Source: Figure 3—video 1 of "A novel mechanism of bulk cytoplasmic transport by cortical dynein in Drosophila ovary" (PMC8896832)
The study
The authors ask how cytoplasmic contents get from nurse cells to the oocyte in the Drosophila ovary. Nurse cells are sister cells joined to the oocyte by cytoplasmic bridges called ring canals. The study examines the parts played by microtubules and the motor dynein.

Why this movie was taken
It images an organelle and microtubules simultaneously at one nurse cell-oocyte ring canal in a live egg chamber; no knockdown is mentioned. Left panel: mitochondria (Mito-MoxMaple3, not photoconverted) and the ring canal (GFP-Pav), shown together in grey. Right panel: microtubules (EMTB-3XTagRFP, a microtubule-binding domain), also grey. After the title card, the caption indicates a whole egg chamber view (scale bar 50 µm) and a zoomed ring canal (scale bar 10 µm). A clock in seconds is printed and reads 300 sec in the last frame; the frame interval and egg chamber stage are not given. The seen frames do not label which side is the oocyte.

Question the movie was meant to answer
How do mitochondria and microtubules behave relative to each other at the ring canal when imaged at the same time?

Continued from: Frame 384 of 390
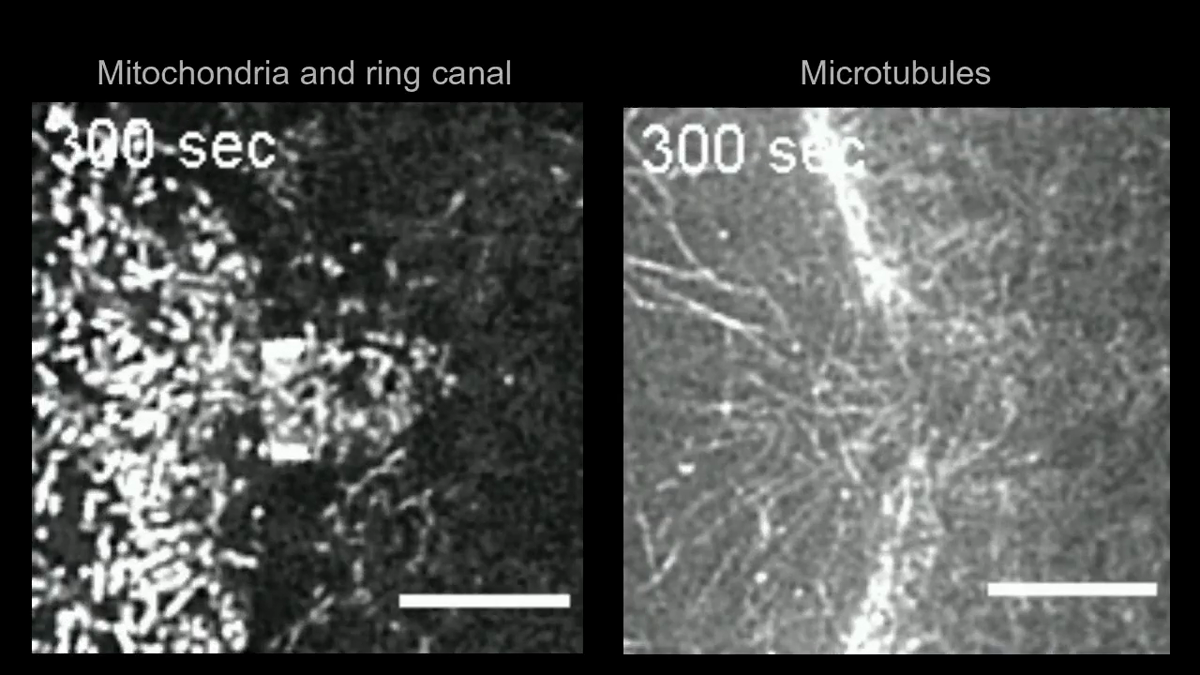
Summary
Nurse cells supply the oocyte through ring canals, here one about 6–7 µm wide with GFP-Pav at its rims. At 0 s, one nurse cell is packed with mitochondria up to this gateway. Its EMTB-labelled microtubules converge on the same spot, where the oocyte's dense anterior microtubule layer is interrupted.

Close up, mitochondria span the canal, many lying along its axis beside long, straight microtubule bundles. They move into the oocyte at roughly 0.03–0.05 µm/s to about 165 s, then at about 0.015 µm/s, with no measurable net drift after 270 s. The filaments bend and regroup by 90–130 s, and the original bundles are largely gone by 165 s. By 300 s many shorter filaments radiate from the opening, some into the oocyte. Mitochondria inside the oocyte loosen, scatter by 165 s, and gather into a rounded mass just past the canal by about 180–220 s.

The rims shift about 1.5 µm the opposite way, together with the cell border, so drift does not explain the inflow; late rim thickening suggests some focal change. Replays add no time beyond 300 s.

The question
The movie answers largely. Mitochondria pass through the canal with a net direction toward the oocyte, and microtubules there are mobile rather than a lasting set of fixed tracks. Movement is partly shared: just inside the oocyte, filaments drift the same way at about 0.01 µm/s, and an arc of microtubules bordering the mitochondrial mass advances about 1.5 µm between 180 and 290 s, nearly at the organelles' pace. In the opening itself, mitochondria move but filaments show no net direction, though lengthwise sliding of evenly coated filaments could be missed. Frames 254, 301, 324 and 384 show this best, with frames 67 and 186 giving the whole-chamber context. This fits common flow or carriage by moving microtubules, without showing which drives which. Dynein is neither labelled nor perturbed here. In a companion movie of the same paper, mitochondria in a dynein-depleted canal are almost motionless while control ones move, so the motor is needed for movement, but that does not identify how it acts.

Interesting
1. Inflow is uneven: fast for under three minutes, then slow, while mitochondria inside the oocyte disperse and regroup. Delivery may come in bouts, or the section may have moved toward the slower canal wall. Confidence is moderate for the slowing in this plane, low for the cause. Photoconverting nurse-cell mitochondria and taking fast z-stacks would separate these.

2. Canal mitochondria lie lengthwise until about 180 s, after the straight bundles bend or break up, and lose order as inflow slows. Flow may orient them, though unseen filaments could too. Confidence is moderate for the timing, low to moderate for the cause. Inert tracer particles would reveal flow; acute microtubule depolymerisation would test dependence on filaments.

3. Adjacent nurse cells differ greatly in mitochondrial signal, and the oocyte stays dim beside a bright supplier. Unequal reporter expression is likely between nurse cells, because filaments in the dim one are sharp; in the oocyte, dilution or depth may also contribute. Confidence is high for the difference, low for the cause. An independent mitochondrial stain with z-stacks would separate reporter level from mitochondrial number, and photoconversion would measure exchange between cells.

